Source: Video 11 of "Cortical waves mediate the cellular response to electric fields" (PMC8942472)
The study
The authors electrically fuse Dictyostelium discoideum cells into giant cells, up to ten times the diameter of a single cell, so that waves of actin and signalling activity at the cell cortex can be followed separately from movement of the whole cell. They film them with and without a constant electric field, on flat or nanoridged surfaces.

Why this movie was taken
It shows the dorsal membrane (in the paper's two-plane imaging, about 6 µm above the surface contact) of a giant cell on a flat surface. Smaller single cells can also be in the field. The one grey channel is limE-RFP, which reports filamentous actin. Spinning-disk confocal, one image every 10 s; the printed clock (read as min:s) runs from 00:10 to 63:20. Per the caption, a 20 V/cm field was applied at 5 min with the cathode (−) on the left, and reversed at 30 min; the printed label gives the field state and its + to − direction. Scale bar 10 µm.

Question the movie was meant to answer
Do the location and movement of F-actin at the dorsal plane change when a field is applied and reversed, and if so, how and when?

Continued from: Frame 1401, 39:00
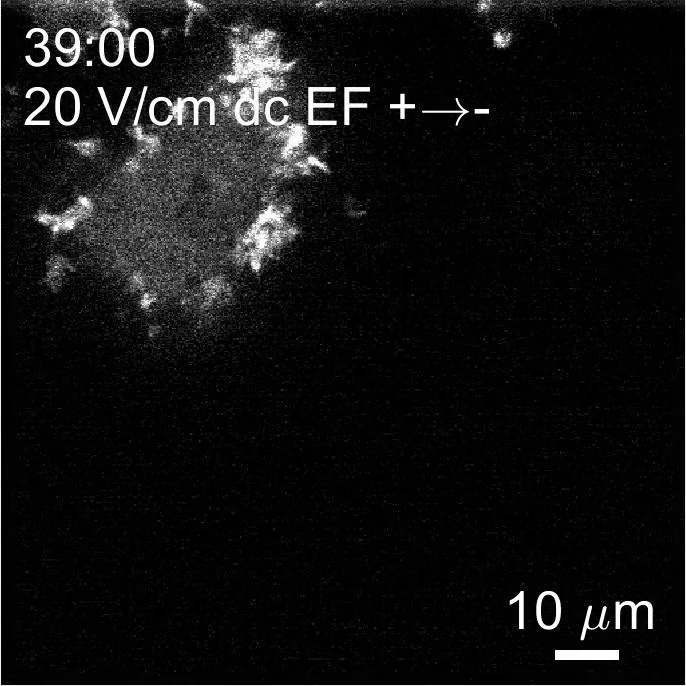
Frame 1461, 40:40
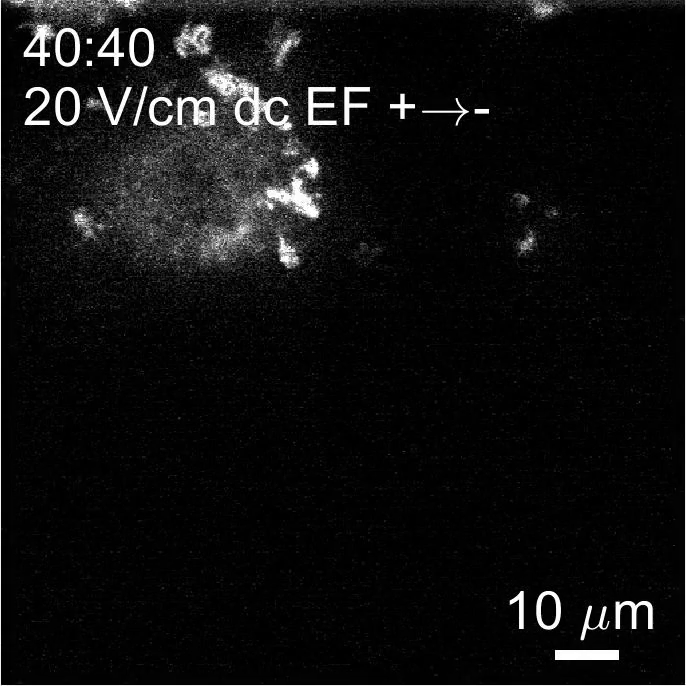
The giant cell strengthens its new polarity about ten minutes after reversal, building F-actin at the cathodal margin while sites elsewhere die down. The lower cathodal cluster spreads along the adjoining margin by 39:30 and forms a chain of ruffles by 39:50, probably through local Ras/PI3K firing that excites neighbouring cortex. The active zone then concentrates toward the cathodal tip. A loop there at 40:20 may be a macropinocytic cup, and a dense cluster remains at 40:40, when about nine-tenths of the F-actin away from the upper edge lies on the cathodal side.

On the anode side, the scattered patches dwindle to one compact site that shifts inward by a few micrometres. This fits a forming rear, but the whole section shrinks and blurs as the focus rises, so weaker sites may lie below. The cathodal edge beside the active cluster advances about 4 µm, an early sign that the body is following its actin. The lower margin also withdraws, as does the contact area in the companion basal recording.

The upper corner cluster breaks up while this front persists, so that contact is not needed to sustain the response. A weakly labelled neighbour still touches the front's lower corner near the substrate, so contact cannot be excluded altogether.

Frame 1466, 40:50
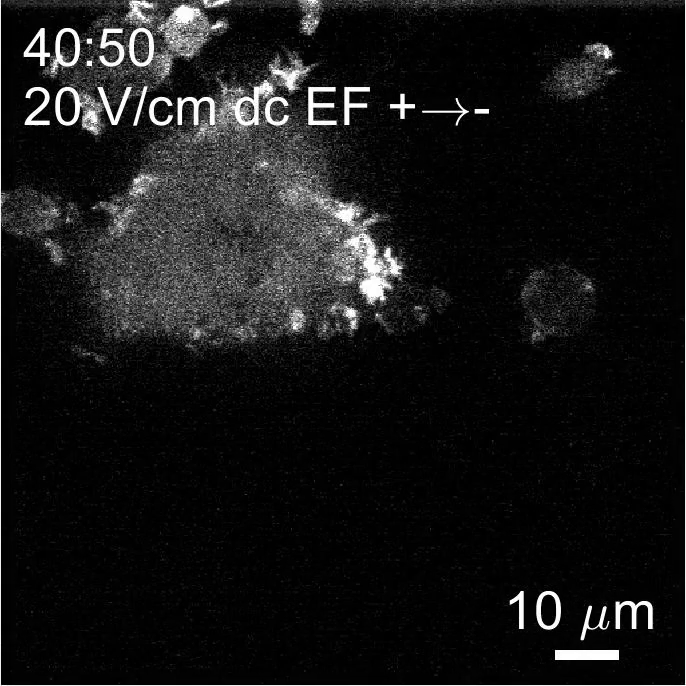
The giant cell keeps its cathodal front, with no demonstrable jump in ten seconds: neighbouring single cells shift the same general way and also gain wider, filled sections, so the field of view moved and the focal plane dropped.

This wider section shows the front's organisation better. F-actin forms a dense chain of ruffles along the cathodal flank, with smaller patches, one partly ring-shaped and possibly a macropinocytic cup, at the lower cathodal corner. Ruffles that looked isolated at 40:40 now adjoin continuous cytoplasm, as expected if they rise from a body that is broader below. The faint patchy extension beyond them is a weakly labelled neighbouring cell touching that corner, which the companion basal recording shows as a separate outline, and not the giant cell's own lamella. Some actin at this corner may therefore belong to the contact.

The anodal flank carries only weak patches, less than a tenth of the F-actin found on the cathodal half below the upper contacts, so local Ras/PI3K firing there is probably much reduced but not abolished. The polarity seen in the higher, smaller section thus holds across the broader body.

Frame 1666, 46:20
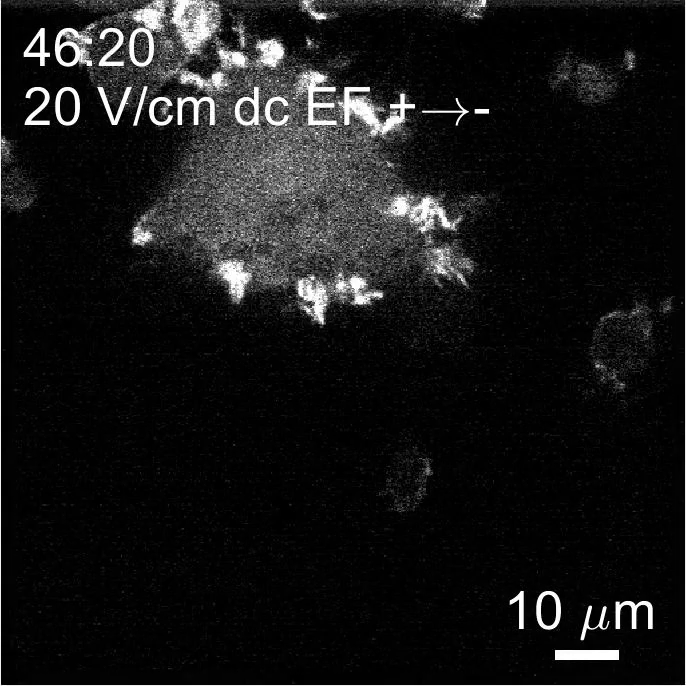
The giant cell now moves toward the new cathode, so its body has followed its actin about 16 minutes after reversal. The cathodal ruffles advance by roughly 10 µm while the single cell beyond the upper cathodal side stays nearly in place, which argues against a field shift.

Dense ruffles fill the front by 41:40, then spread along most of the cathodal flank by 42:40. They thin to separate strips by 45:30, but re-form as two clusters by 46:20. Repeated local Ras/PI3K firing probably renews this front.

The anodal end tapers into a rear: its flank patches disappear by 42:40, leaving one compact tuft that is drawn cathodally by about 12 µm, probably by myosin II contraction. The tuft outlasts contact with a neighbour.

Actin also appears on the lower margin from 43:30 and extends anodally as three clusters, so firing is biased, not confined. A ring about 8 µm across at the lower cathodal corner at 43:30 lies over a weakly labelled neighbour. It breaks up by 45:30 as that cell slides away below, trailing a row of actin spots, so it was probably a cup or grip around the neighbour, not a macropinocytic cup.

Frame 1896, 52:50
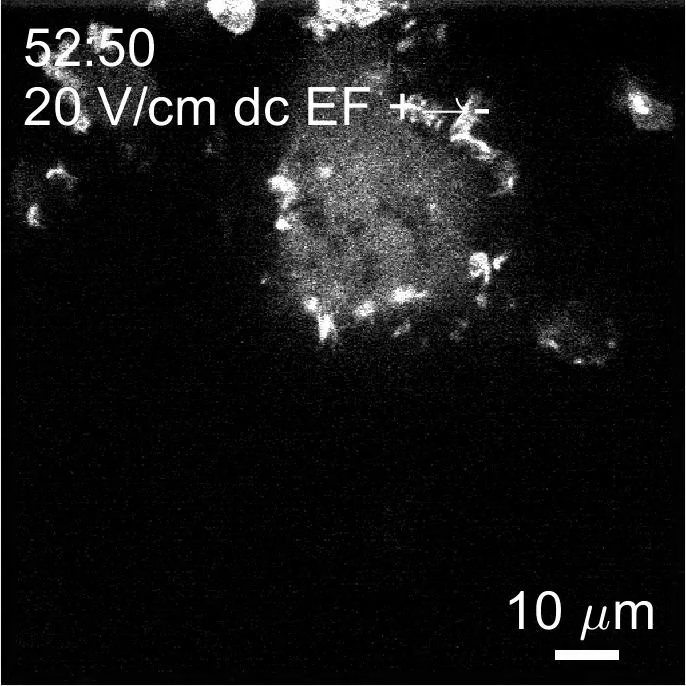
The giant cell keeps migrating toward the cathode, now mainly by drawing in its rear. The anodal margin moves up to about 20 µm cathodally, fastest before 47:30, while the front gains only about 5-8 µm, so the section shortens along the field. The tuft at the tapered rear disappears by 47:30 and the edge is smooth by 48:30, consistent with myosin II contraction.

The front pulses. A ring-like ruffle at 47:30, possibly a macropinocytic cup, breaks up, and only a small remnant remains at 48:30. By 50:30 a dense chain has re-formed, probably through renewed Ras/PI3K firing; it then splits, leaving an upper arc and a lower cluster at 52:50.

The rear is not permanently silenced, and its firing coincides with a halt. A dense lower cluster at 49:30 reaches the lower anodal corner by 50:30, and patches line that flank by 51:40, suggesting lateral spread of excitation or successive local firing. The anodal margin, which had withdrawn about 3 µm per minute, stays almost still from 50:00 to 52:00. Two compact sites remain at 52:50 as it begins to move again. New branched actin there probably opposes contraction, stalling retraction without reversing it.

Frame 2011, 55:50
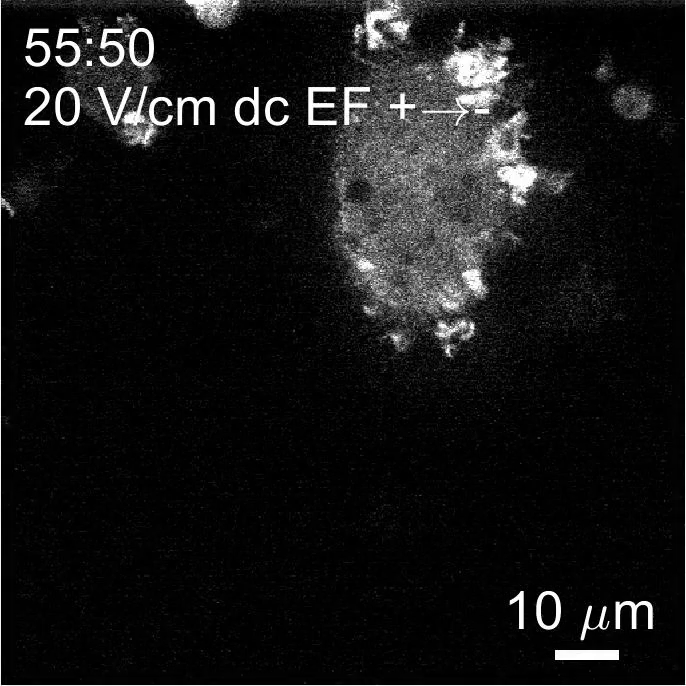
The giant cell restores a clearer front-rear axis about 26 minutes after reversal, clearing F-actin from its rear while rebuilding it at the cathodal front. The two anodal sites weaken from 53:10 to 53:50 and are essentially gone by 54:50. The smooth margin left behind withdraws about 9 µm over the interval, while the single cell beyond the front stays nearly in place, so this is true movement. Suppressed Ras/PI3K firing and myosin II contraction probably cause it.

At the front, the upper arc thickens by 53:10, and ruffles extend down most of the cathodal flank by 54:50. They then gather into two dense upper clusters by 55:30, probably through renewed local firing. These ruffles advance only about 3 µm, so rear retraction still dominates and the section narrows along the field.

The lower margin fires separately: a dense row builds at 53:50-54:20, then breaks into patches. It does not spread up the anodal flank, unlike the activity at 49:30-51:40, although a few weak spots remain at that corner.

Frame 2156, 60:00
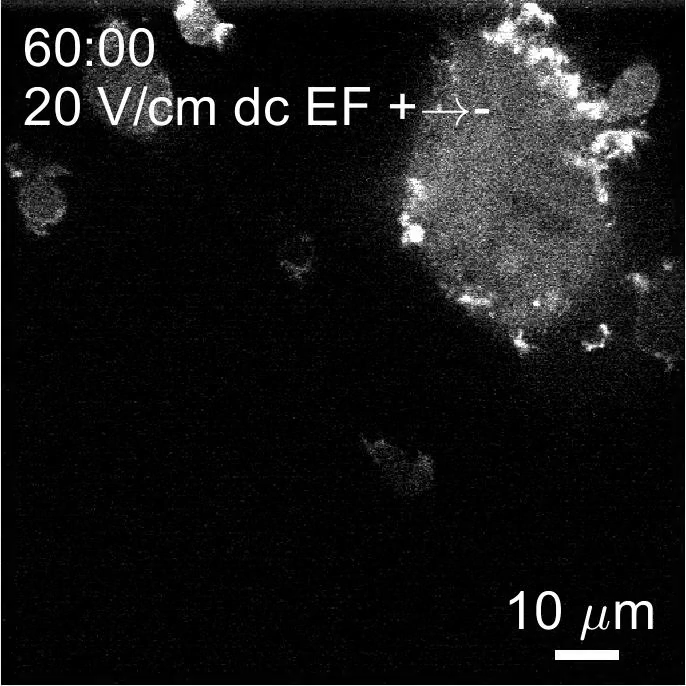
The giant cell now migrates toward the cathode as a whole, its front gaining roughly 14 µm and its rear about 10-11 µm in four minutes, so rear retraction no longer dominates. A single cell ahead stays nearly in place until the giant cell reaches it, confirming true movement. The fuller, wider section from 57:20 probably includes a focus drop, since other cells fill out too.

The front pulses again: ruffles gather into a dense band by 57:10, and the mid-cathodal flank is almost bare by 58:40. A long chain then builds along the upper cathodal edge by 60:00, with another cluster at the single-cell contact. This fits renewed Ras/PI3K firing after inhibition; contact may add to it, or the neighbour may contribute some of the actin.

Lower-margin activity moves from the cathodal side at 57:10 to the anodal corner at 58:40, then weakens, and compact anodal patches strengthen by 60:00. The rear moves about 4 µm per minute while it is bare, until 57:30, but only about 3 µm in the next two and a half minutes. As before, firing at the rear accompanies slower retraction, so the field biases firing without silencing the rear.

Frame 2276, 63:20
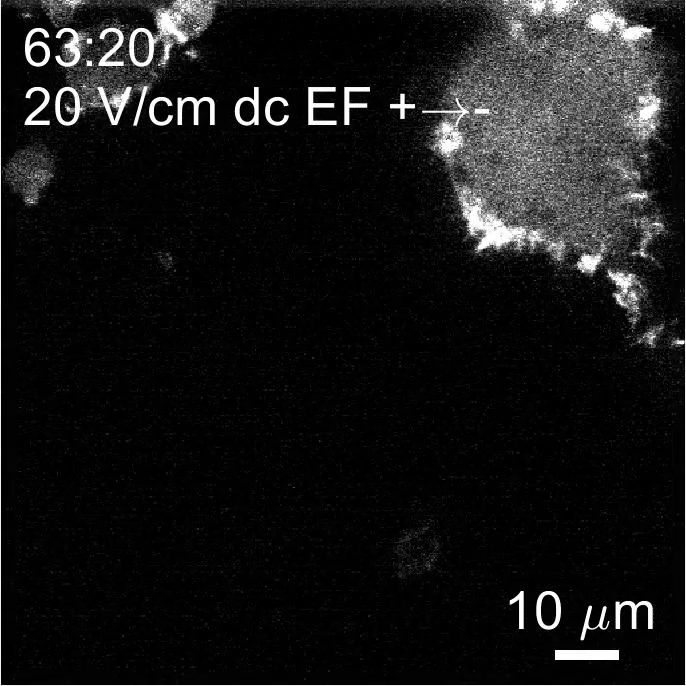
The giant cell keeps migrating toward the cathode as the movie nears its end, but slows as its rear fires again. The compact anodal patches are gone by 61:10, leaving a thin F-actin line along the smooth lower anodal edge until 62:10, consistent with contractile cortex and probably myosin II. While this edge is bare, the anodal margin withdraws about 5-7 µm, up to 62:00. By 62:50 a dense band lines it and a patch projects from the anodal margin, suggesting renewed Ras/PI3K firing once inhibition eases, and the margin gains only another 1-2 µm by 63:20.

At the front, ruffles extend down the cathodal flank by 61:10-61:40 and become spiky. The front gains about 7 µm, mostly by 62:10, when its lower part reaches the edge of the field, and then thins while the rear brightens. The contacted single cell loses its separate outline by 62:10; whether it is overridden or displaced is unclear, and another neighbour may contribute some actin at the lower cathodal corner.

Overall, reversal redirects F-actin after about eight minutes and the body later, but the field biases firing without abolishing it at the rear.

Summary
The giant cell's cortex assembles F-actin at many marginal sites that ignite, spread briefly and fade, probably through local Ras/PI3K excitation followed by inhibition, though only limE-RFP is seen here. Without a field (to 09:50), several sites compete and the cell shifts mainly across the future field axis. The field label appears at 10:00, later than the caption's 5 min. A cathodal lean at 16:50 is lost by 22:30, when most F-actin faces the anode. The anodal side then withdraws about 16 µm in a minute (22:30-23:30) and loses its F-actin by 23:10. A front-rear axis forms from 25:00, with F-actin mostly cathodal from about 27:00 to 29:50.

The field is reversed at 30:00, yet the old axis persists to 36:20. Anodal F-actin then declines, the two sides are equal near 38:00, and a cathodal front stands on the former rear by 39:00-40:40. The body clearly follows by 46:20, first mainly by rear retraction, then as a whole by 60:00. The front pulses and the rear sometimes fires again, as at 63:20.

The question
The movie answers it partly: clearly for reversal, less so for onset. After reversal, dorsal F-actin moves to the new cathodal side by loss on the old front and new assembly in the old rear, after about eight minutes (36:20, 38:00, 39:00), and the body follows (46:20, 60:00). After first application, the response is slow and unsteady: sites remain on both sides at 12:50, the anodal side dominates at 22:30, and polarity is convincing only from 25:00-27:00, so spontaneous drift could contribute. The companion basal recording of this cell shows waves still running beneath the anodal half at 23:30-25:00, so the two surfaces need not polarise together. The field biases where F-actin appears rather than confining it (63:20). One cell, focus steps (05:20, 12:50, 20:30, 31:00, 40:50, 57:20) and neighbour contacts leave typical timing unresolved.

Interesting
1. The cell keeps its old axis for over six minutes after reversal, its smooth rear withdrawing toward the new anode. Developed single cells shifted F-actin in about 4.3 min (PMC7500600). Polarity may carry a memory held by contractile cortex or refractory signalling, longer in a giant cell. Confidence: moderate; one cell, one reversal. Test: image Ras, PIP3 and myosin II sensors in many giant cells, compare myosin II-null cells, and vary the first exposure time.

2. The rear fires again under a sustained field (50:00-52:00, 58:40-60:00, 62:30-63:20), and each time its retraction slows or stalls, resuming when the edge clears. The front-rear balance may pulse through competition between branched actin and contraction at the rear. Confidence: high for recurrence, moderate for the link, low for mechanism. Test: map firing and edge speed around the margin in two planes over several field strengths, with a myosin II reporter.

3. Rings about 8-10 µm across form where weakly labelled neighbours touch (13:00-17:10, 43:30), on either side of the field. They are probably cups or grips around these cells, outlasting ordinary macropinocytic cups (30-130 s, PMC7614961), and contact may override the field locally. Confidence: moderate. Test: label neighbours a second colour, add fluorescent dextran and take z-stacks.

